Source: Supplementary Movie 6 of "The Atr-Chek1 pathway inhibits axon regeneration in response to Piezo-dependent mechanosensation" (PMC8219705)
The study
The authors cut axons of larval sensory neurons with a two-photon laser and test how the Atr-Chek1 checkpoint pathway and its associated proteins, such as Rad17, affect regrowth and function. Class III da neurons sense gentle touch, and their axons enter the ventral nerve cord (VNC) in segment order.

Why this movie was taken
It belongs to the behavioural test after VNC injury. The larva has Rad17 knocked down by RNAi in class III da neurons. The T1 and T2 (thoracic) axon bundles in the VNC were injured at 72 h after egg laying; the larva is tested 48 h after injury. An eyelash touches injured segments (T1, T2) and then uninjured ones (T3 and A1, first abdominal). Printed labels give the segments touched and the authors' score: 0 no response, 1 stop, 2 recoil or turn, 3 one step back, 4 two or more steps back. No fluorescence is shown. Frame interval, touch strength and scale are not stated.

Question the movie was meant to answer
How does this larva respond to gentle touch on the injured segments and on the uninjured segments?

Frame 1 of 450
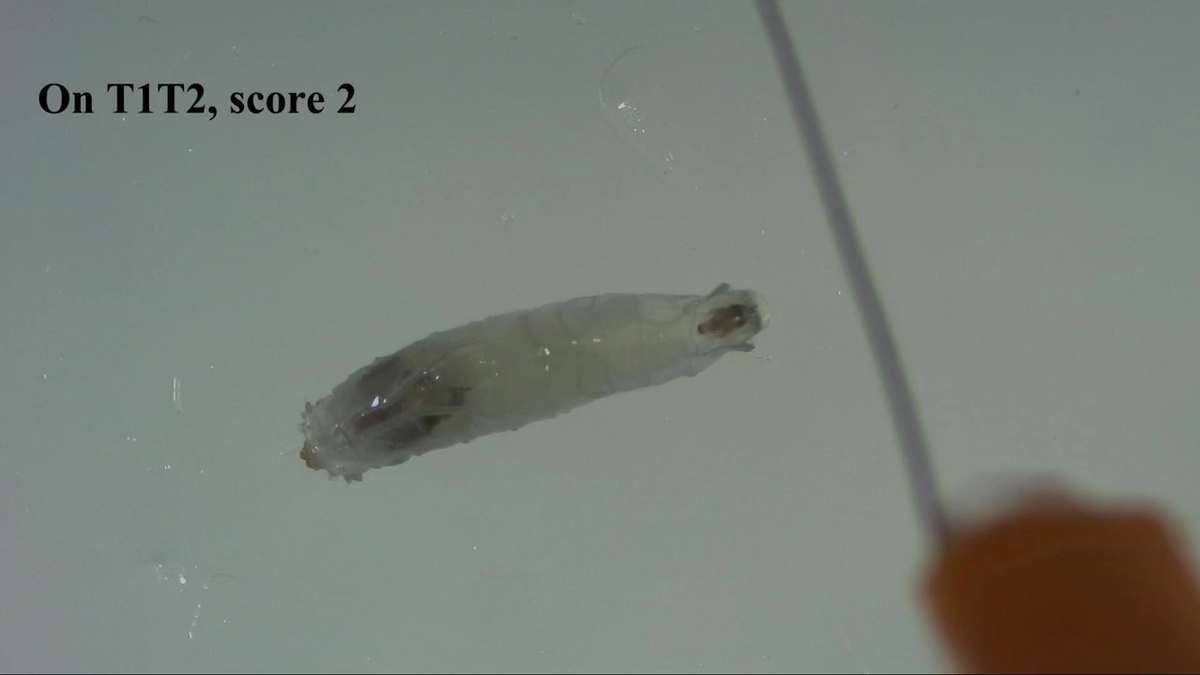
This is a touch reflex circuit in an intact third-instar larva, about 120 h after egg laying. Class III da neurons spread dendrites beneath the epidermis. From other work, gentle touch opens mechanosensitive channels there, notably NompC, and the axons carry spikes into the VNC. Central circuits then drive body-wall muscles to pause, recoil, turn or back up.

Lasering the T1 and T2 bundles should cut off input from those segments while sparing skin, dendrites and muscle, so T3 and A1 serve as controls within the same animal. Rad17 helps activate Atr at damaged DNA in other systems; knocking it down in these neurons tests whether that pathway restrains regrowth. A response from T1/T2 would be consistent with restored input, but spared axons or touch spreading to neighbouring segments could also produce one.

The larva has not yet been touched: the eyelash lies clear, just ahead of the head. Dark mouthparts, flanked by what are probably the anterior spiracles, mark the head; the opposite end bears spiky papillae, with dark gut contents showing through the cuticle nearby. The head looks drawn in, perhaps one phase of crawling, though a single frame cannot show movement. The printed score of 2 is the authors' verdict on a response still to come.

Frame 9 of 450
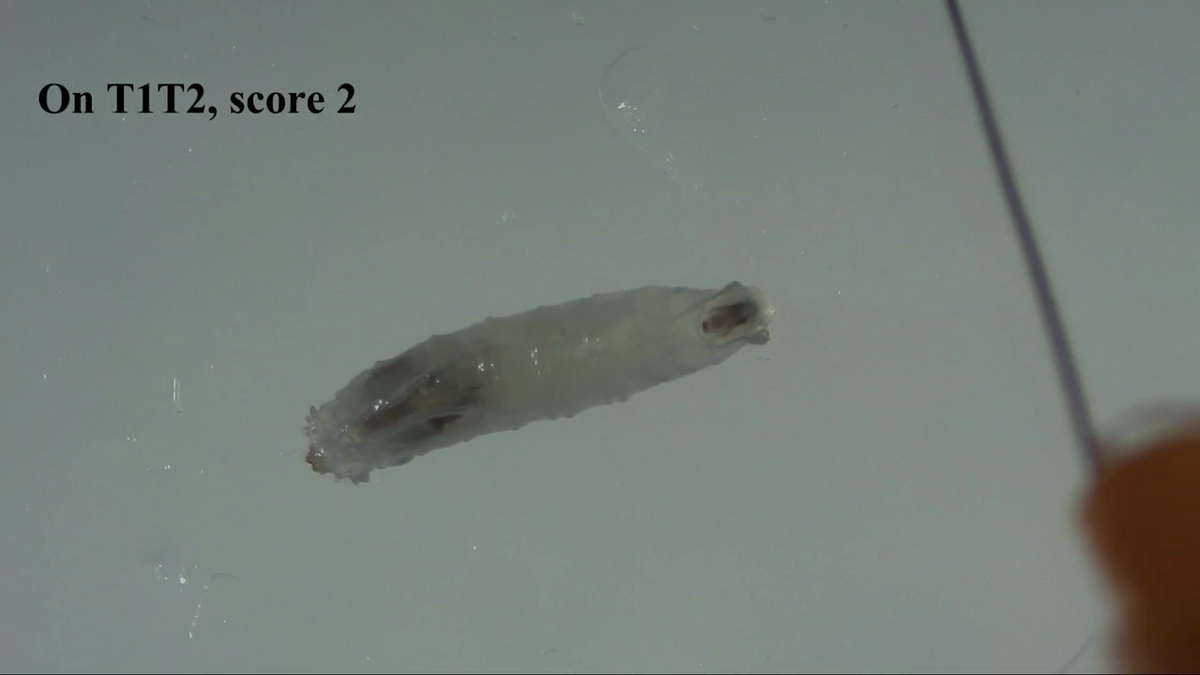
The larva has still not been touched, so its touch circuit has received no test stimulus: the eyelash moves farther from the head during this interval. Anything the animal does here is baseline behaviour and cannot count toward the T1/T2 score.

The body stays almost still, then edges slightly headward at the very end, with the tail and mouthparts advancing by similar small amounts and the dark gut contents shifting forward too. This is probably the start of a spontaneous forward stride. In other work on larval crawling, tail, gut and head move forward together early in the stride, before a muscle contraction wave travels from tail to head. No such wave is clear yet, and a small postural adjustment or slip on the wet surface would look much the same. If crawling does begin, it will provide the ongoing movement against which a touch-evoked pause, recoil or turn can be recognised.

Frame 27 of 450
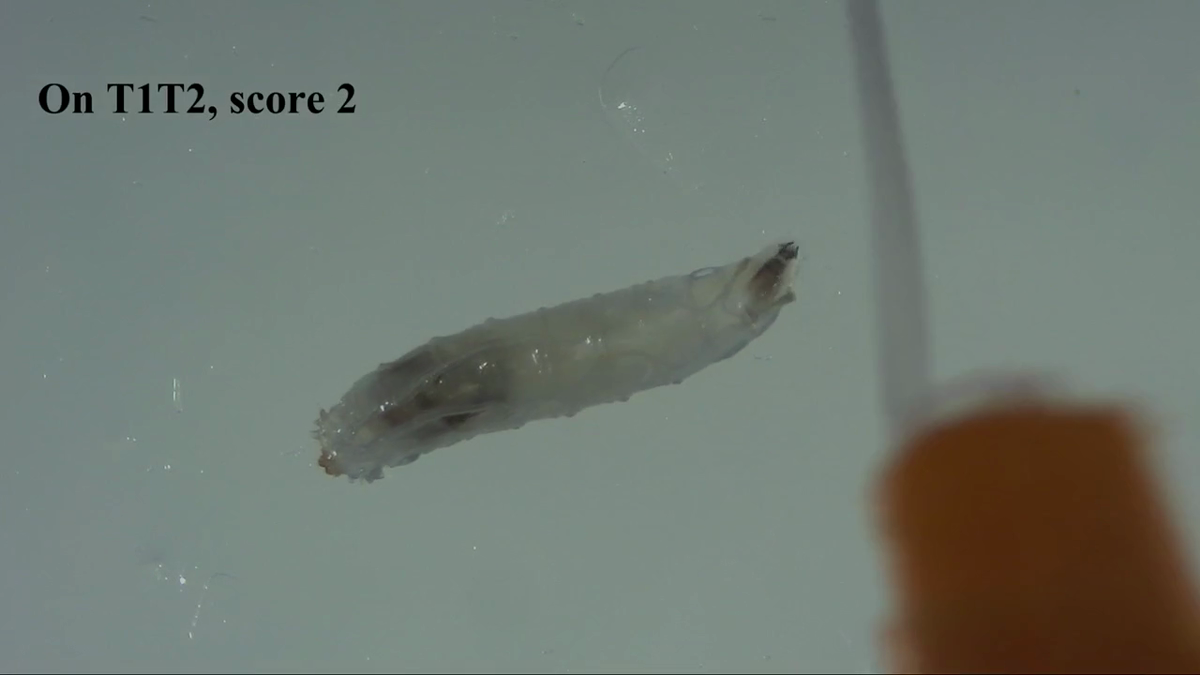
The larva, still untouched, pushes its head out and swings it to one side, so its motor circuits are active without any test stimulus. The drawn-in front end lengthens and narrows, and the dark mouth hooks come to lie at its tip. The head angles away from the body axis first and then keeps extending, while the tail and gut creep forward by a smaller amount.

This strengthens the earlier guess that a forward stride is beginning, although no clear contraction wave is visible along the abdomen. Probably, internal fluid pressure extends the thorax as its longitudinal muscles relax, while stronger contraction on one side bends the head. Exploratory head casting would look similar.

The eyelash comes back toward the head but remains clear of it, blurred and apparently held above. Because a turn can earn a score of 2, this spontaneous bend must be kept separate from any response after contact.

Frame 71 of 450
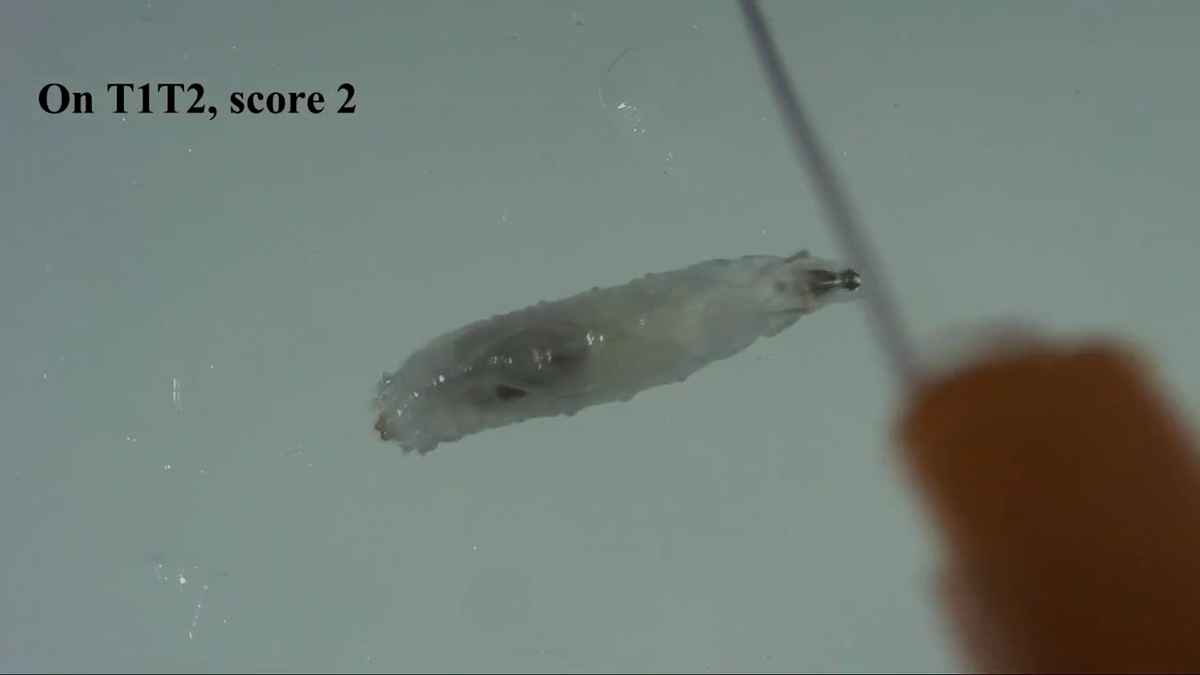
The eyelash now reaches the larva, but the animal keeps crawling forward, with no clear recoil. The head shortens and draws in its mouth hooks while the eyelash is still clear, so that retraction precedes touch. The eyelash then meets, or at least overlaps, the extending head tip and stays there as the larva advances, before blurring as it lifts. Tail, gut and head all shift forward, which supports locomotion over a postural slip, although individual contraction waves remain unresolved.

During apparent contact the head swings back across the body axis, ending with the mouth hooks extended. This could be a weak touch-evoked turn, or continued head casting.

The contact also seems to lie at the mouthparts rather than clearly on T1 or T2. From other work, head sense organs send axons to the brain and subesophageal zone by separate nerves, bypassing the lesioned bundles. This head swing is therefore weak evidence that class III input has been restored.

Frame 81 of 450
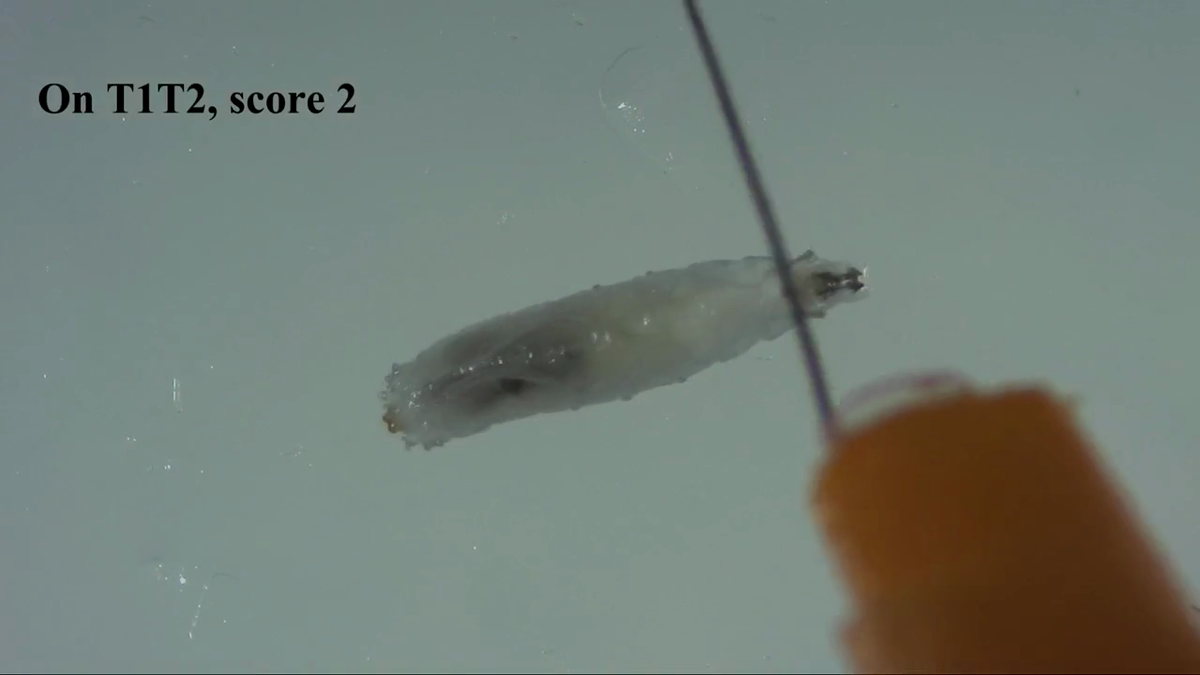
The eyelash now reaches the right place for the test. It comes down into the larva's focal plane and sweeps back from the mouth hooks to lie across the anterior thorax, just behind the probable anterior spiracles. Those spiracles sit near the T1/T2 border, so this is a much better candidate stimulus to the injured segments than the earlier overlap at the mouthparts. Contact is likely, although no dent in the cuticle proves it.

The larva has not yet recoiled, turned or backed up. Its tail, gut and spiracles edge headward, while the mouth hooks advance less, so the head shortens slightly. That could be the end of head extension within the ongoing stride or the first sign of withdrawal. Since the eyelash reaches the thorax only at the end, the lack of a clear reaction says little about whether T1/T2 axons have reconnected; the next movement is the informative one.

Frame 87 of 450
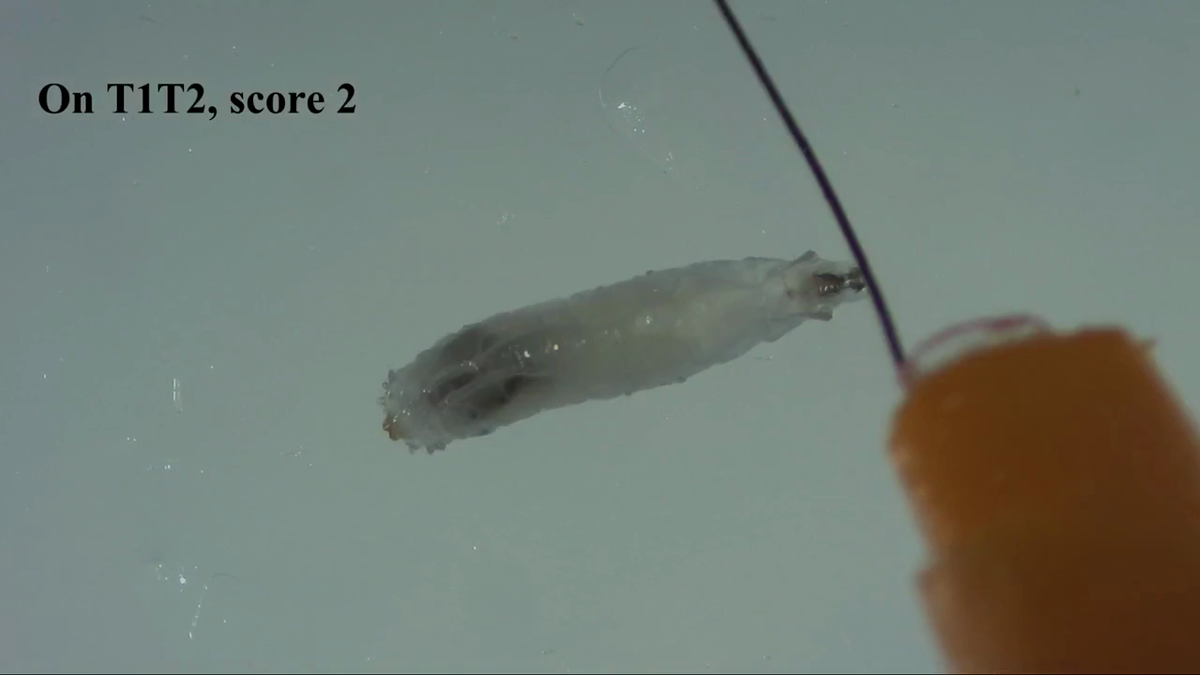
The larva's forward progress stalls after the thoracic stroke. The tail and mouth hooks hold almost the same positions while the eyelash slides from just behind the anterior spiracles, over the head, to the mouthparts. A pause would fit class III input interrupting crawling circuits, but a lull between strides would look the same over so short an interval. No recoil, turn or backward step is visible, so the score of 2 is not yet explained.

Inside this still outline the dark gut contents slide rearward by about nine percent of body length, having been carried headward during the stride. In other work a forward stride alternates a piston phase, when head and tail advance together, with a wave phase, when contraction travels forward along the segments (PMC9199175). The slide probably marks that wave phase, with the rear segments relaxing and refilling as contraction moves on. It therefore fits the ordinary end of a stride, without excluding an added effect of touch.

The eyelash ends visibly bowed at the mouth hooks, so it is probably loaded against the head or the substrate. Because it has now swept both thorax and head, any later reaction could include input from head sense organs that bypasses the injured bundles.

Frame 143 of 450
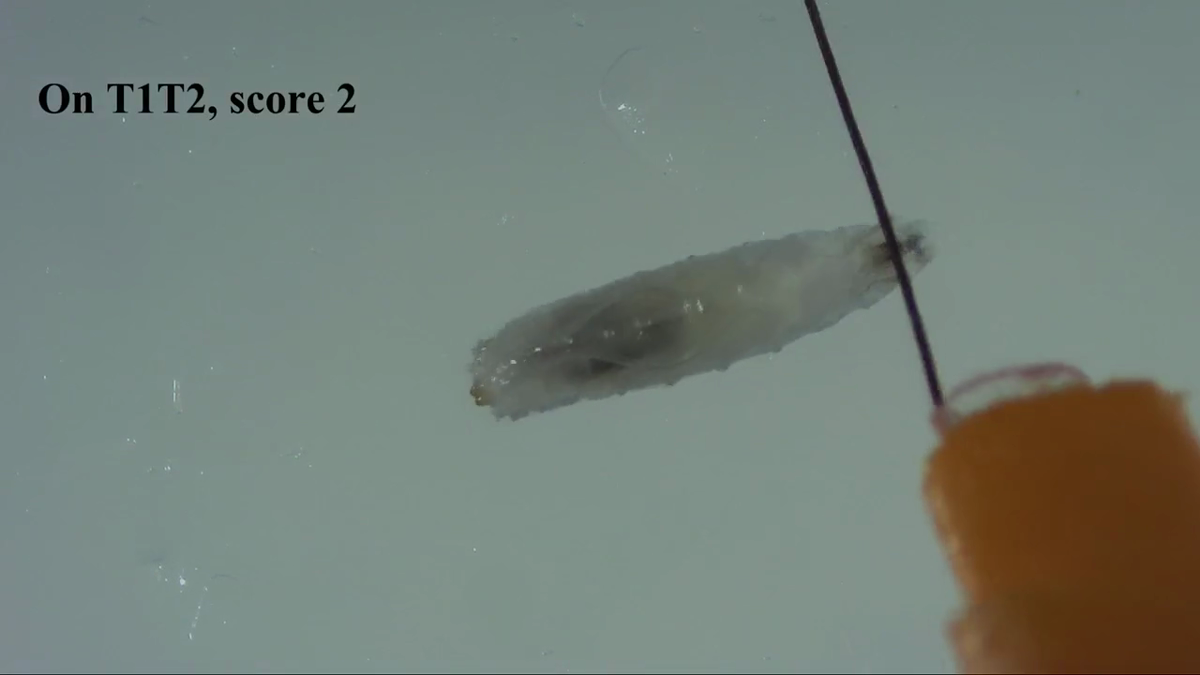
The larva pauses, tucks its head and then resumes crawling into a second touch, so any response to the first stroke was brief. The tail and head stay almost in place after the eyelash lifts. The mouth hooks then withdraw into a blunt front end while the hair is clear. This could be a delayed, mild recoil, but the larva drew in its hooks the same way before any contact, so the tuck is probably part of its stride.

The gut contents and tail then move headward and the hooks push out again, as expected of a new forward stride. The eyelash meets the advancing front end and lies across the head and probably T1, near the anterior spiracles. From there the tail keeps advancing while the head tip barely does, and the body shortens. Touch may be arresting head extension, but the hair may simply be blocking it, or the stride may be ending. No clear turn or backward step has followed yet.

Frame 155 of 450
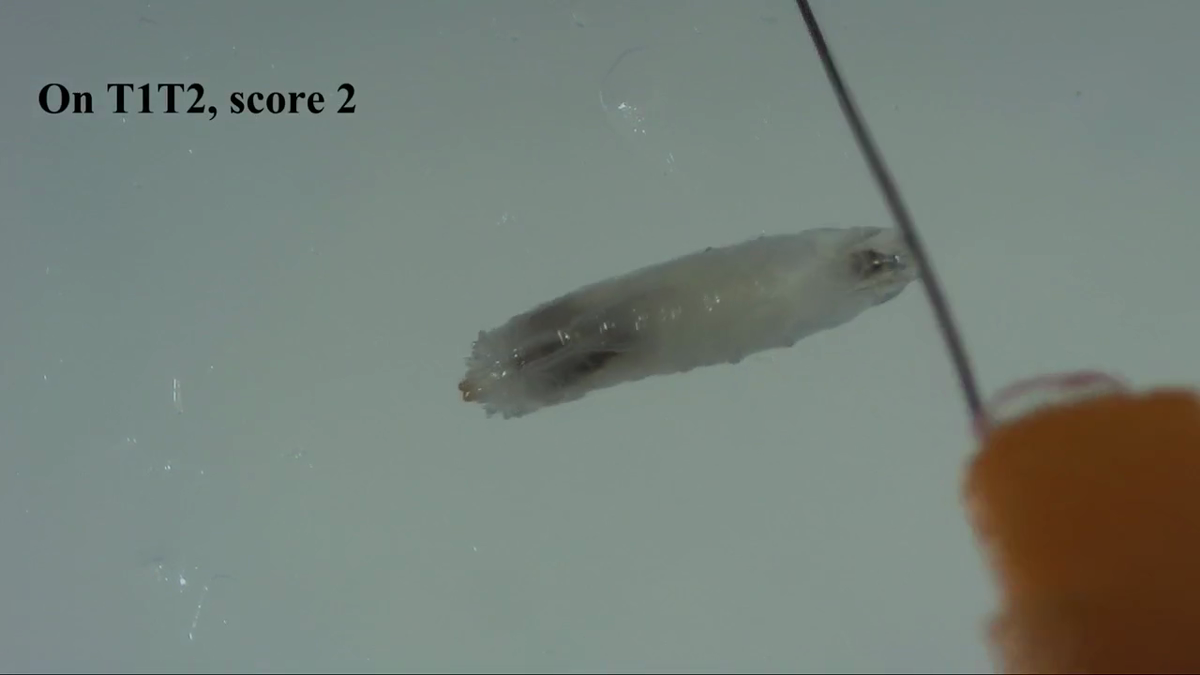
The larva now gives its clearest candidate response so far, a small recoil. The head first pushes slightly farther out beneath the eyelash while the tail edges forward, so contact does not stop the stride at once. The mouth hooks then draw back into the thorax while the hair still lies across the head and hardly moves. Under that same contact the tail and dark gut contents begin to shift rearward, and they continue as the hair slips off the head tip and starts to lift. By then the tail has retreated by about five percent of body length, roughly a quarter of what it gained in the preceding stride.

Head withdrawal followed by tail retreat fits touch input switching the motor circuits from forward drive to anterior contraction and a brief push back. In other work, larvae touched on the head or thorax quickly withdraw the anterior segments (PMC3514245), and ablating class III neurons largely abolishes backward movement evoked by an eyelash (PMC7605633). The earlier hook tucks lacked this rearward tail shift, so this one is less easily explained by the stride alone. Because it starts before the hair moves, release of the hair cannot have begun it, although release or a slip could add to it.

No full backward step is visible, which agrees with a score of 2. Because the hair lies over head and probably T1, the response still does not prove restored T1/T2 input.

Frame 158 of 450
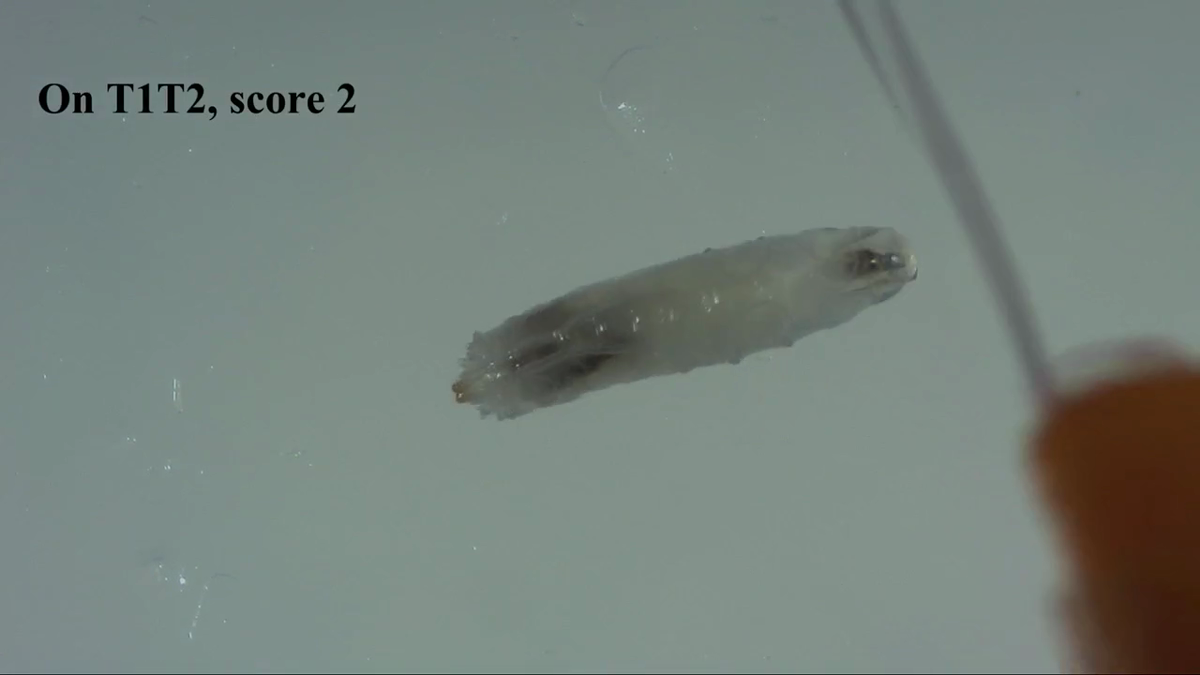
The larva adds another small rearward shift as the eyelash comes away from its head, but takes no clear backward step. Larva and hair first hold exactly still together, with the softened hair just ahead of the head tip. The hair then lifts clear, the tail slips back by about one or two percent of body length and the mouth hooks draw back slightly, while the midbody barely moves. Exact stillness followed by a sudden jump reflects repeated video frames, so neither a pause nor a fast reaction can be timed here.

This retreat probably continues the recoil, which began while the hair was still pressed on the head, with brief contraction at the front and relaxation or lengthening at the rear. Elastic rebound as the load comes off could add to it. The animal does not resume crawling in this interval, which remains compatible with score 2, but head contact still leaves input through the T1/T2 axons unproven.

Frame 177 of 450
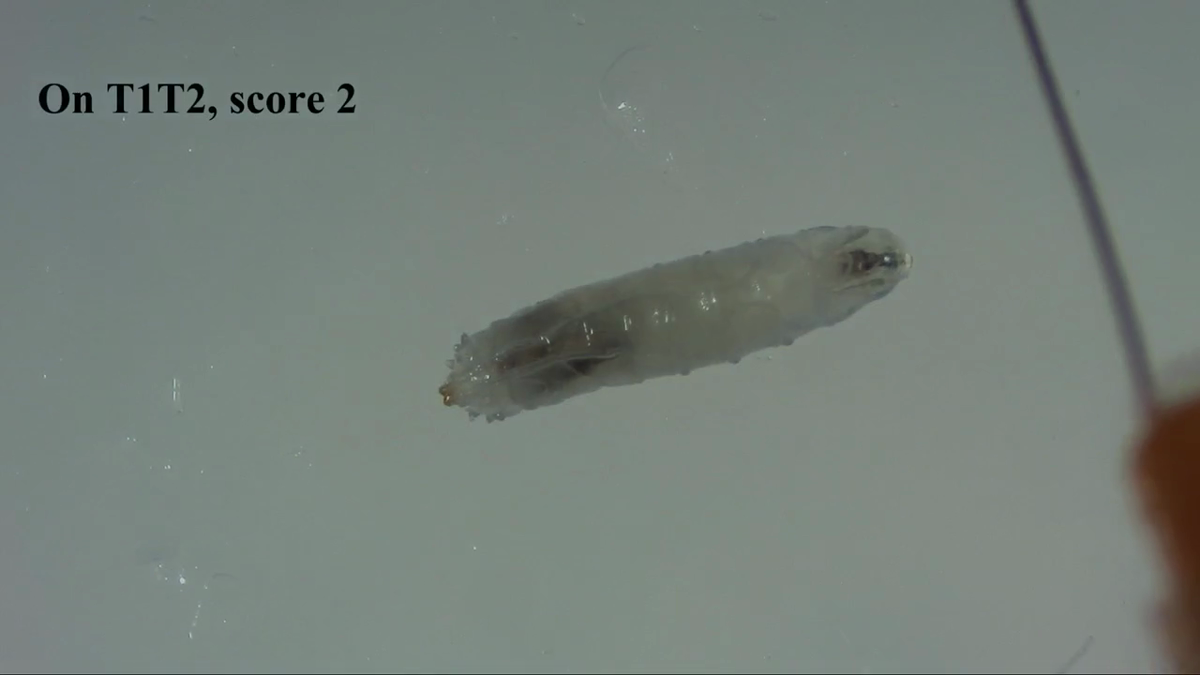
The larva keeps easing rearward after the eyelash has left it, then settles into a pause. The tail retreats over roughly the first half of the interval by about two to three percent of body length and then holds. The midbody and mouth hooks shift back less, so the body lengthens slightly, mainly at the rear, where the terminal papillae and posterior spiracles stand out more clearly.

Because this drift outlasts contact, pressure from the hair cannot be pushing the animal, and instant elastic rebound explains it less well. Posterior muscles are probably relaxing as the stride is abandoned, letting internal pressure re-extend the tail; slow passive recovery of the body wall remains possible.

No backward contraction wave, full backward step or turn appears, and forward crawling has not resumed. A small recoil followed by a pause fits score 2, but the earlier head contact still leaves the sensory route through T1/T2 unproven.

